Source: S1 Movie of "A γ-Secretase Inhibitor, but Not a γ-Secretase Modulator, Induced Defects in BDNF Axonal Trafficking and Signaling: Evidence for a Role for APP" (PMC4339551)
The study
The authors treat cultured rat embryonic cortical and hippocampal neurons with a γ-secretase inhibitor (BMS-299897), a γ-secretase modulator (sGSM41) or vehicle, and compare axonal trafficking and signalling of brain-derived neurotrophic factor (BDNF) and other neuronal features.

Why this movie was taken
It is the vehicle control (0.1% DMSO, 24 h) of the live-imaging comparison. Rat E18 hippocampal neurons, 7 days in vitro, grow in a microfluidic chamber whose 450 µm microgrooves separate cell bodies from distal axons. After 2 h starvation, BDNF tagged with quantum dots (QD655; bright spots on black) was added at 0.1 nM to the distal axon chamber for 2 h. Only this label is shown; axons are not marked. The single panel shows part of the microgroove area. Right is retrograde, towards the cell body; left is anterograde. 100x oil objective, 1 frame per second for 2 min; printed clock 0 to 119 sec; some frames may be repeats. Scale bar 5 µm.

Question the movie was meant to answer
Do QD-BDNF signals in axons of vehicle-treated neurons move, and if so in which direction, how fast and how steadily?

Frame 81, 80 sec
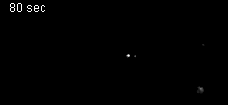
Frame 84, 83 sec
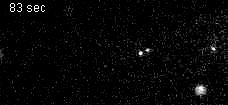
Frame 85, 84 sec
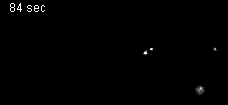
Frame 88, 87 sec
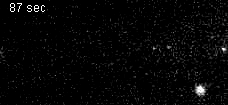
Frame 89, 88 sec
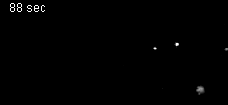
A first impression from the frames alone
A slow BDNF endosome speeds up only while a faster one travels beside it. Seen, with rough contact-sheet distances against the scale bar: alone, the sharp endosome averages about 0.2 µm/s from 34 to 68 s, with stalls. After the follower closes to about 1.2 µm at 71 s, it jumps to about 0.9 µm/s by 74 s and averages about 0.6 µm/s to 84 s, with the gap staying between about 0.7 and 1.9 µm. If the two swap order at 85-87 s, the same endosome falls back to about 0.1-0.2 µm/s once the other leaves. Two slow phases around one fast phase that matches the companionship suggest an interaction. Inference: a transient tether, both riding one larger or moving structure such as a tubule, mitochondrion or sliding microtubule, or motor sharing. The notes treated the pair as independent because the gap fluctuates, but an elastic link would also let it fluctuate. Alternatives: chance, or an easier stretch of axon, since the fast cargo also ran well through there. This is one pair, and without a swap the slow-fast-slow pattern breaks.

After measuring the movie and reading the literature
Slow BDNF cargo's fast run alongside another
In one pair, a slow packet of growth factor in an axon ran about three times faster for 15 seconds from the moment a quicker packet caught up with it and slowed again when overtaken, but their second-by-second steps were unrelated, so chance or a loose link could both explain it.

The test that would decide this, many close encounters pooled with labelled axons at high frame rate, cannot be run here. This is one event in one pair.

What is seen: a quantum-dot-labelled BDNF cargo creeps towards the cell body at 0.21 µm/s for 37 s, runs at 0.63 µm/s for 15 s, then creeps at 0.14 µm/s. A second cargo, arriving at 0.82 µm/s, is within 1.6 µm at frame 70, stays 0.7 to 2.1 µm away through the run, and leaves at 1.0 µm/s. The slow cargo's breaks lie at frames 70 and 84. The pattern needs the two to swap order at frames 86-87; lateral position favours that, spot width weakly. "Only" in company is unsafe: a defocused spot, probably the same cargo, ran alone at about 0.5 µm/s at frames 25-33.

What is untested: cause. Elastic partners should share steps. These do not (r = -0.19, no significant lag), and simulated elastic pairs give so low a value in about 2% of runs or fewer. But a slack link that pulls only when taut gives it in 6 to 21% of runs, against 24% with no link, so the test cannot exclude that. The gap wanders as far as with shuffled steps, though it is narrower than in 86% of simulated independent pairs. The cargoes change sides, suggesting different tracks. The matching end is built in, because companions part when speeds differ.

The start is the only real coincidence. The slow cargo runs within about a second of the follower's arrival, while the follower nearly stalls. Chance would place an onset within two seconds about 9% of the time, before allowing for having picked this event. Other encounters do not support a rule: the slow cargo was not sped up near a third one (that one is out of focus), nor was a near-still cargo in S3. In S4 an overtaken cargo did speed up, 0.21 to 0.64 µm/s, but it had begun moving beforehand. The third cargo ran alone at 0.76 µm/s through the same stretch, so company is not required for speed.

The paper plots this event unremarked in Fig 2B. The nearest known result is coordinated QD-BDNF pairs under 2 µm apart in DRG axons (PMC9008462), which share runs and pauses; only the meeting, swap and parting differ.

My judgement: a real speed change, most likely a spontaneous run beside a passing neighbour (62%), with a loose interaction possible and unresolved.

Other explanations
1. Loose or intermittent coupling (slack tether, hitchhiking, nudging, one cargo freeing another): about 24%. For: onset timing, matched mean speeds (0.63, 0.64), modestly narrow gap (14% under independence), S4 speed rise after a pass. Against: order swap, lateral crossing, no step correlation (decisive only against an elastic link), no speed-up in two other encounters: L with T (1.3 to 3.6 µm apart, frames 59-63, L 0.18 µm/s; T defocused, perhaps another depth) and S3.
2. Shared local event, such as a block near x = 92-96 px clearing: about 9%. For: L crawled and F stalled there, then both ran. Against: T passed without slowing.
3. Easier axon stretch as sole cause: about 4%. For: T alone ran 0.76 µm/s through x = 93-153 px. Against: T and F were fast where L was slow, and L stopped where F sped up.
4. Stage drift or frame artefact: under 1%; T's steps are unrelated and the bright blob stays put.
Separately, about 10% that identities did not swap; then L stays fast and F turns slow, removing the slow-fast-slow pattern but not the onset.

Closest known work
Nearest: PMC9008462 (opened), QD-BDNF in DRG sensory axons. Same: pairs or triplets along one axon (n = 6), separation changing but under 2 µm, for 40 s and over 50 µm; also solo runs between pauses. Different: those pairs share active and paused phases and are thought likely to be in one compartment; no catch-up, overtaking or parting in the passages read. Left as new here: one pair that met, ran together, swapped order and parted, without correlated steps.
PMC10645962 (opened), label-free tracking in COS-7: bound two-cargo units up to about 350 nm apart, highly correlated, rarely splitting. Different: not axons; spacing and correlation unlike this pair.
PMC7873188 (abstract only): vesicles pause at microtubule ends, fitting solo stop-and-go.
PMC6890474 (abstract only): RNA granules hitchhike on lysosomes; different cargo, tethered.

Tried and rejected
- Elastic link by step correlation at lags -3 to +3 s, with simulated positive control: not seen. Slack link: the test lacks power, so not rejected.
- Gap narrower than shuffled steps: no (45% of shuffles as narrow); narrower than independent fast cargoes: 14%.
- Encounters elsewhere: automated linking of S2-S6 lost jumpy cargo in S5 and S6, so that silence counts for nothing. S3 frames 57-64: a runner stops about 1.3-1.5 µm behind a near-still spot, which stays at x = 179-180 px; they merge near frame 66 and identities after that are unsure. S4: bright spot still at frames 90-99, starts by 101 while the streaking cargo is far behind, is passed at 104-105, then 0.64 µm/s.
- Brightness-based identity: invalid, contrast rescaled.
- T as a product of L splitting at frame 58: untestable, dim objects vanish in the dark frames before.
- Cannot be run here: location-matched solo speeds for many cargoes, faster imaging, membrane or microtubule label.

